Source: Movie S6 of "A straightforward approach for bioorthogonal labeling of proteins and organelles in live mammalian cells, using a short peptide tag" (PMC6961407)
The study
The authors design a 14-residue tag for the start of a protein. It carries one non-canonical amino acid (BCN-Lys), to which a small tetrazine dye can be attached in living cells. They test it on markers of many organelles.

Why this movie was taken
It is one of a set of live recordings of tagged organelle markers. A COS7 cell expresses tagged Exo70, which the paper uses as an exosomal marker, and was incubated with the dye TAMRA-tetrazine. The single greyscale panel shows TAMRA fluorescence; brighter means more dye. The paper notes that this method is known to give non-specific staining of the nucleus. Single confocal slices on a spinning-disk microscope, 37 °C. The caption gives 1 s intervals; the printed clock runs from 00:00:00 to 00:29:00, read here as 29 s to fit that interval, though the clock format is not stated. Scale bar 10 µm.

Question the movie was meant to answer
Where does the dye signal appear in a living cell expressing tagged Exo70, and how does it behave over time?

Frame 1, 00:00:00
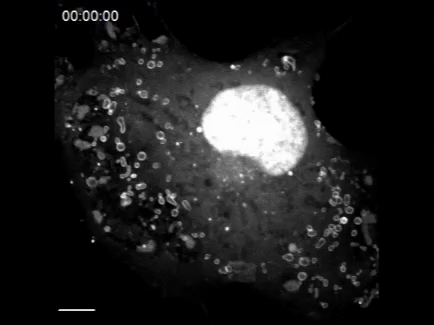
Exo70 is a subunit of the exocyst, the complex that tethers secretory vesicles to the plasma membrane before they fuse; in other work it binds the membrane through PI(4,5)P2 [PMC4571095]. Here a COS7 cell makes Exo70 with BCN-Lys in its tag, and TAMRA-tetrazine reacts with that residue, so the recording asks which structures carry dye and how they move over seconds.

At the start, the cell carries dye on many round or elongated bodies, mostly toward its periphery on both sides of the nucleus. Their bright rims indicate label on a bounding membrane, consistent with membrane-bound Exo70. Many are 1 to 2.5 µm across, far larger than single exosomes or typical secretory vesicles, so they may be enlarged endosomes or vacuoles, perhaps promoted by overexpression. In the thin periphery, however, several ring interiors are brighter than their surroundings, so some could be cytosol-filled protrusions cut across; overexpressed Exo70 induces protrusions in other cells [PMC6949295]. Broader peripheral patches could be membrane cut en face, and small puncta near the nuclear indentation may be carriers or dye aggregates.

The cytosol holds a diffuse haze, probably a mix of soluble Exo70, unbound dye and labelled tRNA. The nucleus is brightest, but dye on BCN-Lys-charged tRNA stains nucleus and cytosol in other COS7 cells labelled this way [PMC6162220], so this is not evidence of nuclear Exo70.

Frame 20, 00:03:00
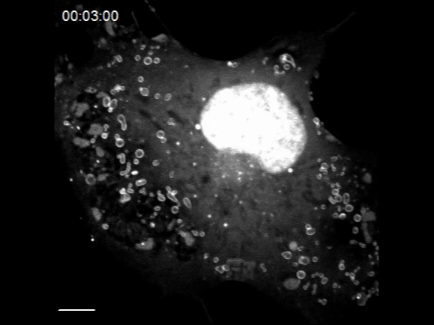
Cytosol withdraws from part of the cell's far periphery, taking several labelled bodies with it. Within the peripheral cluster on the far side of the nucleus, the haze falls to about a sixth of its starting level by 1 s and to the level outside the cell by 2 s, leaving a clear bay about 6 µm across. Rings on its nuclear side are still there at 1 s, then vanish together by 2 s, and a brightly filled body at its edge is cut down to a bright cap. Haze near the nucleus, the thin cell margin and rings elsewhere stay as they were, so a shift of the whole slice is unlikely. The cell surface may have dipped locally through this level, or a dye-free space such as a vacuole may have expanded and displaced the bodies; neither surface is marked. No larger ring forms, so merging is unlikely, and secretion cannot be shown.

Elsewhere the labelled bodies idle rather than travel: rings, tubules and touching pairs keep their neighbours and share a small drift, which fits large bodies held by a crowded cytoplasm. Puncta in the nuclear indentation shift more, as small carriers would.

Dark, elongated gaps in the cytosolic haze near the nucleus reshape slightly; they may be mitochondria excluding soluble label. The nucleus shows no clear change, as expected of retained, nonspecific dye.

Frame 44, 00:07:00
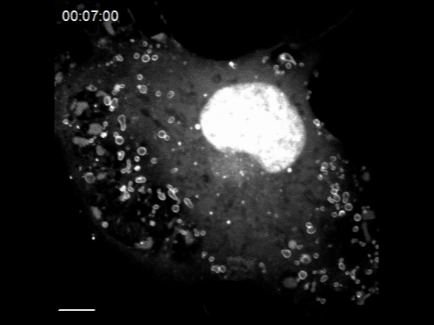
The labelled compartments stay tethered and jostle in place over these four seconds, with no convincing fusion, fission or delivery to the cell surface. Most rings and puncta shift by about 1 µm or less, often together with their neighbours. This is slower than a sustained motor-driven run, typically around 1 µm per second in other cells. A touching pair between the nucleus and the peripheral cluster pivots without merging, and a nearby faint ring turns and changes outline. Contact alone is therefore not leading to fusion here, and cytoplasmic crowding or brief motor tugs could explain the movement. Puncta in the nuclear indentation rearrange more, again as smaller carriers would.

The broad peripheral patches and thin cell margin fade at 5 s, return at 6 s and partly fade again at 7 s while most rings persist. These are probably brief focus shifts, which place the patches and thin lamella at a different depth from the rings and fit flat membrane cut en face. The bay that opened earlier in the far peripheral cluster behaves differently: it stays free of haze in every exposure, and its lost rings do not return when the margin does, so that change was local and lasting.

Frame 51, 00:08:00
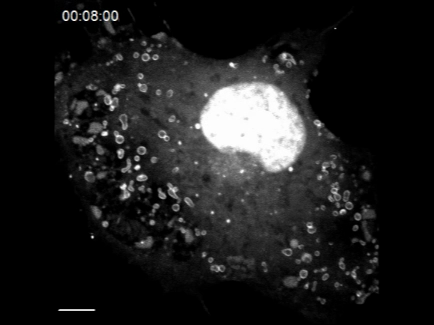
The cell's thin margin becomes visible on several sides at once, beyond the lower edge and around the upper corner past the nucleus, while the rings stay in place. Lamellipodia in other cells advance by micrometres per minute, so gaining several micrometres within a second is too fast for protrusion. The optical slice has more likely settled closer to the coverslip, where a COS7 cell's flat lamella lies. The dark spots in the nucleus change at the same time, which fits a new depth. Haze in this lamella suggests that soluble Exo70 or unbound dye reaches the edge.

The labelled compartments still show no clear fusion or fission: touching pairs remain two bodies, and an elongated ring beside the peripheral cluster only changes outline slightly. A faint ring between that cluster and the nucleus dims, and puncta at the nuclear indentation rearrange, but the focus change could explain both, so neither demonstrates transport.

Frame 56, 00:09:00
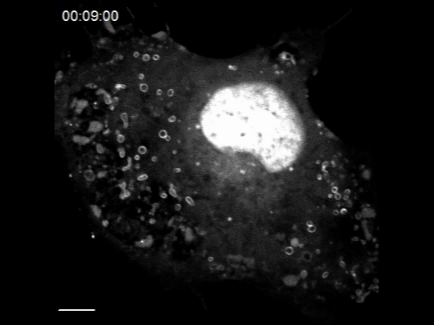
The compartments are probably holding their places while the optical slice moves to another depth. Rings and puncta dim together on both sides of the nucleus, in the nuclear indentation and beside the lower margin, and the cytosolic haze beside the nucleus falls by about 30%, whereas the broad peripheral patches and thin lamella remain. Nearly nine in ten of the bodies still visible sit where a labelled body was one second earlier. Coordinated secretion or loss of Exo70 from so many membranes within one second is unlikely. The nucleus, too, shows a new pattern of dark spots and a softer edge, as another level through it would. The bay that opened by 2 s needs a separate explanation, because the haze around it did not dim when its rings vanished.

Toward the far periphery, a brightly filled body now has a dark centre and only a faint rim. It may be a vacuole first cut through its membrane cap and now through a lumen that excludes the cytosolic haze, though a different body at this depth is possible. A nearby teardrop-shaped ring looks rounder, perhaps because a membrane tug relaxed or the slice changed. The touching pair between the nucleus and the opposite cluster remains two bodies, so fusion is still not evident.

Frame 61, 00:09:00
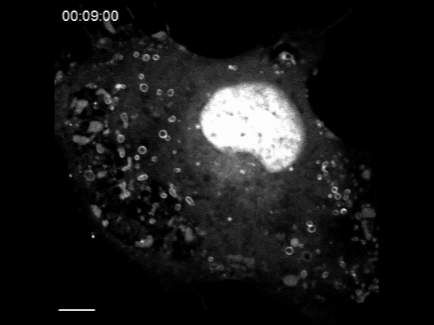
The cell shows no change here: every labelled ring, punctum and peripheral patch keeps its place and shape, including the touching pairs and the dark-centred body near the far periphery. The clock also stays at 9 s, so this is most likely the same exposure repeated, and it says nothing about whether the compartments paused or whether Exo70 remained stably bound to their membranes. The questions left open at the last time point, chiefly whether the dimmed rings are still in the cell at another depth and whether the dark-centred body is a vacuole cut through its lumen, need a later exposure to answer.

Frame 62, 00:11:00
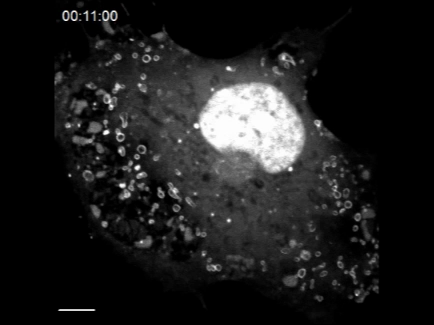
The cell brings back into view much the same set of labelled bodies, most likely because the slice has moved again. Rings and puncta brighten across both peripheries and the lower margin, and most occupy places where a body was seen at 8 or 9 s; the haze beside the nucleus also regains its earlier level. The main exception is between the nucleus and the opposite cluster, where several rings, including the touching pair, dim or vanish. Since everything else stayed in place, those rings probably sit at a different height. The clearer fine processes at the cell edge suggest a level nearer the coverslip, so the missing rings may lie above it.

A row of three rings near the upper margin barely shifts, showing that tethering persists. The dark-centred body on the far side gives way to a brightly filled one almost in place, supporting a vacuole cut through its membrane, though a neighbour could have moved in. A touching pair nearby leaves one faint ring, which the depth change makes ambiguous as fusion.

Round dark bodies now appear below the nuclear indentation, probably organelles or vacuoles that exclude the cytosolic haze and lack Exo70 label.

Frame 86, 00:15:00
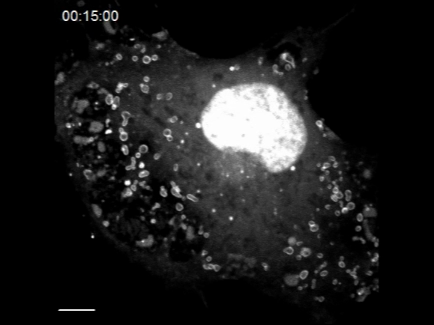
The labelled compartments that seemed lost at 11 s were still in the cell: by 12 s, as the slice probably shifts back, the touching pair and neighbouring rings between the nucleus and the opposite cluster return almost in place. On the far side, the single faint ring is again a touching pair, so its earlier appearance was probably not fusion. The nuclear dark spots and the round dark bodies below the indentation fade at the same step, fitting another depth.

From 12 to 15 s, the compartments jostle by about a micrometre or less, and the touching pairs stay separate. A keyhole-shaped compartment keeps its narrow neck without dividing, perhaps under membrane tension or cytoskeletal pull. At the lower margin, a row of touching rings becomes harder to separate, but merging cannot be established. Between that row and the peripheral cluster, a patch of thin cytoplasm clears into a rounded, haze-free space that widens from about 3 to 5 µm. It could be an enlarging vacuole or a local dip in the cell surface.

Small puncta reappear around the nuclear indentation and rearrange. They could be recycling-endosome carriers, on which exocyst acts in other cells [PMC4571095], but no marker tests that here.

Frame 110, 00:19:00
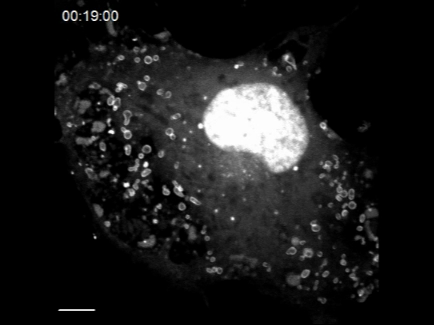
The cytosol is drawing back around a large labelled ring in the peripheral cluster. By 19 s a haze-free gap has opened along the ring's outer side, covering roughly a quarter of its surroundings, and the rounded clear space near the lower margin also empties further. The ring itself persists, with an interior now far brighter than the gap. It therefore seems to hold dye-bearing material, either cytosol in a protrusion or dye inside a vesicle.

The labelled bodies remain separate and mostly tethered, with no convincing fusion, fission or secretion. Much of their displacement, roughly half a micrometre, is shared with the nucleus, so it reflects drift of the whole cell or stage rather than transport. The touching rings at the lower margin resolve as three distinct bodies by 19 s, so their earlier blurring was not merging.

The keyhole-shaped compartment keeps a single outline while its narrow neck broadens and shortens. A local pull has probably eased, letting membrane flow back into the body, although tilt could contribute. The neighbouring pair nearer the nucleus remains two rings. Clearer cell edges at 19 s suggest a slight change in depth. Puncta in the nuclear indentation still rearrange, but cannot be followed individually.

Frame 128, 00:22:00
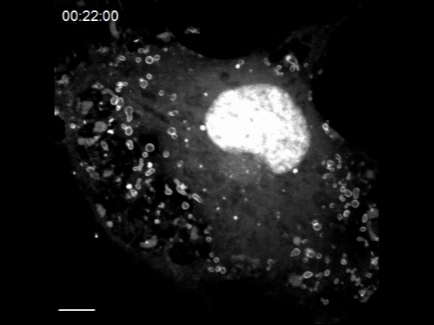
The haze-free bay beside the large ring nearly doubles, from about a quarter to over two fifths of the ring's surroundings, and joins the darkening space around the rest of the peripheral cluster. The ring stays intact and its interior dims little. The receding haze is thus not caused by loss of the labelled bodies; cytosol is leaving this level locally, perhaps as the cell thins or a vacuole-like space widens.

Proximity between labelled bodies is reversible: beyond the keyhole-shaped body, toward the nucleus, two nearly touching rings draw apart over about two seconds by roughly 1 µm, each keeping its outline. One moves much further than its partner, so drift alone cannot explain it; a brief motor tug or release of a weak tether could. A small-and-large pair closer to the nucleus stays joined, and the keyhole's neck neither pinches off nor retracts fully.

Near the far margin, an elongated ring again looks like two touching bodies. It was already two-lobed at 8 and 12 s, so turning in the slice is likelier than fission.

A cluster about 4 µm wide appears beyond the upper margin within a second, while another object outside the cell disappears. Both are far larger than exosomes and leave no visible path from the cell, so floating debris is likelier than secretion.

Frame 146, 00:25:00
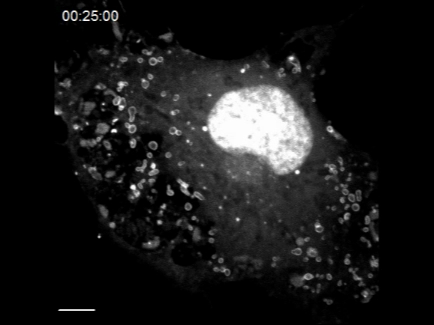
Contact between two labelled compartments can survive a large swing: in the small-and-large pair beside the nucleus, the smaller ring pivots around its partner by roughly 40°, about half of it between 24 and 25 s. The two stay in contact without opening into one outline. The large ring also lags behind the drift of about 0.8 µm shown by the nucleus, so the pair is moving within the cytoplasm. A tether holding the membranes together while a motor or cytoskeletal filament tugs one of them is a reasonable guess, but tilt within the slice could contribute.

Elsewhere, the rings that separated earlier remain apart, the keyhole-shaped body keeps its neck, and the three rings at the lower margin shift as a row. The haze-free bay by the large ring persists with little net growth, and the ring inside it stays intact. Convincing fusion, fission or secretion is still absent.

Outside the cell, the cluster seems to jump about 10 µm by 23 s and is gone by 24 s, which strengthens the floating-debris reading.

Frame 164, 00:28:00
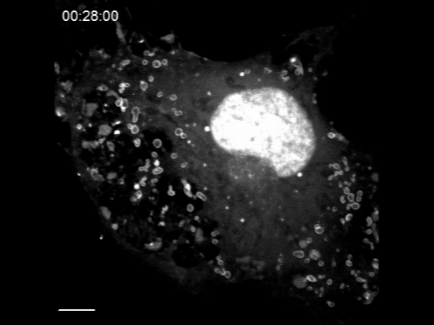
The labelled compartments near the nucleus are being moved locally, in opposite directions, while keeping their partners. Beyond the keyhole-shaped body, the two rings that separated earlier shift together away from the nucleus by roughly 1.7 µm relative to its drift, spread over the three seconds with their spacing nearly unchanged. The small-and-large pair instead moves about 1 µm toward the nucleus, ahead of the drift it previously lagged behind. Its smaller ring swings back by about 20°, undoing roughly half of the earlier pivot, without merging. A to-and-fro swing strengthens the idea of a persistent, flexible contact. Stage drift cannot produce opposing movements; motor tugs on different filaments, or shear in the surrounding cytoskeleton, probably could.

The large ring in the peripheral cluster is now almost surrounded by the haze-free bay, yet its interior stays about as bright as the nearby cytosol. Blur from its rim cannot explain this, because signal falls nearly to zero just outside the rim. It therefore contains dye-bearing material, as a protrusion or a dye-filled vesicle would.

Contacts also seem to form: just above the row of three at the lower margin, two rings come close enough to appear to touch, but both outlines persist, so this is not fusion. The keyhole's neck persists, and no compartment convincingly delivers its membrane to the cell surface.

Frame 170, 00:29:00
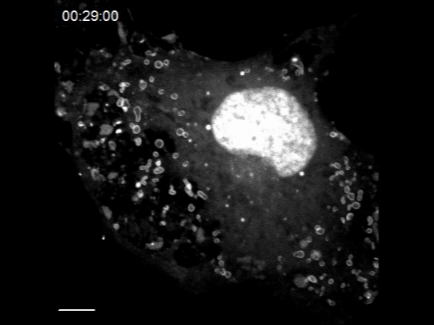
The labelled compartments end the recording still tethered and separate, with the opposing movements near the nucleus subsiding. Beyond the keyhole-shaped body, rings stop retreating from the nucleus and now follow the roughly 0.4 µm shift it shares with most compartments. A speck outside the cell shifts the same way, so this is mostly stage drift. The small-and-large pair reverses its swing again, by only 10 to 15°, and stays in contact. Rocking around a lasting contact fits this better than sustained motor transport.

The row of three at the lower margin stays put as its surroundings drift, so it may be locally anchored, and the rings just above it still touch without merging.

Over 29 s, dye stays on the rims of large, slow bodies, consistent with membrane-bound Exo70, with no convincing fusion or secretion. Around them the cytosol has partly withdrawn: haze-free space in the peripheral cluster nearest the large ring has roughly doubled, even allowing for the overall dimming of the haze. Rare secretion events could be missed in one thin slice. Whether the bodies are endosomes or cell-surface protrusions, and whether any is a source of exosomes, remains untested without a second marker.

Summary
Exo70 is an exocyst subunit that, in other work, binds PI(4,5)P2-rich membrane and helps tether vesicles before fusion. Here TAMRA reports tagged Exo70 together with background dye. At 0 s, dye outlines many 1 to 2.5 µm rings and elongated bodies on both sides of the nucleus, amid a diffuse cytosolic haze. By 2 s, cytosol clears locally from the far peripheral cluster, leaving a bay about 6 µm across, and several rings there vanish. Most other bodies keep their neighbours for 29 s. At 9 s many dim together but most return in place by 11 or 12 s, so a depth change is likelier than secretion. From about 15 s, haze also recedes around rings in the opposite cluster. Proximity proves reversible or lasting: two rings separate by 22 s, while a small-and-large pair stays joined, pivots about 40° by 25 s and swings partly back by 28 s. Between 25 and 28 s this pair and the separated rings move in opposite directions, so stage drift alone cannot explain their motion. Nucleus and an outside speck end about 3 µm from their starting places, mostly drift. Fusion and fission remain unproven. All speeds assume the clock reads seconds; the 10 s exposure is missing.

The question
Partly answered. Dye lies on the rims of numerous bodies, in puncta and broad patches, diffusely in the cytosol, and most strongly in the nucleus; 00:00:00 and 00:08:00 show this well. Nuclear signal, and some haze, is probably dye on BCN-Lys-charged tRNA, known from other COS7 cells [PMC6162220]. The paper's TAMRA recordings of CD63 and an ER marker also show nuclear signal but no such field of peripheral rings, so the rings are not a general effect of the dye; those recordings are projections of other cells, not strict controls. Over time the bodies mostly jostle locally, as 00:00:00, 00:22:00 and 00:29:00 show; 00:09:00 and 00:11:00 warn that disappearance can mean a changed slice. The movie shows no exosome release, and no single exosome could be resolved by size. Without a dye-only control or second marker, it cannot prove that the rims are Exo70 or that the bodies are exosomal.

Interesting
First, haze recedes around peripheral rings: one large ring lies in haze at 8 s but in a dark bay by 22 to 29 s, its interior still about as bright as cytosol while signal just outside its rim is near zero. That it holds dye is fairly certain. Some rings could therefore be cytosol-filled protrusions, which overexpressed Exo70 induces in other cells [PMC6949295], rather than endosomes; confidence is low, because a vesicle with dye in its lumen would look alike and the bay's edge carries no bright rim. Z-stacks with a soluble fluorescent protein and an extracellular dye would test this, and would show whether the bays are outside medium or vacuoles.

Second, the small-and-large pair stays joined at 0 and 29 s and whenever it is in the slice, despite rocking back and forth. Persistent contact is fairly certain; a molecular tether is a guess. Faster volumetric imaging, with acute Exo70 or exocyst loss, would test it.

Third, the keyhole-shaped body keeps a neck that broadens and shortens by 19 s without dividing. Changing membrane tension or cytoskeletal pull could explain this; confidence is moderate for the shape change and low for the cause. Actin and microtubule markers with brief depolymerisation would distinguish them.

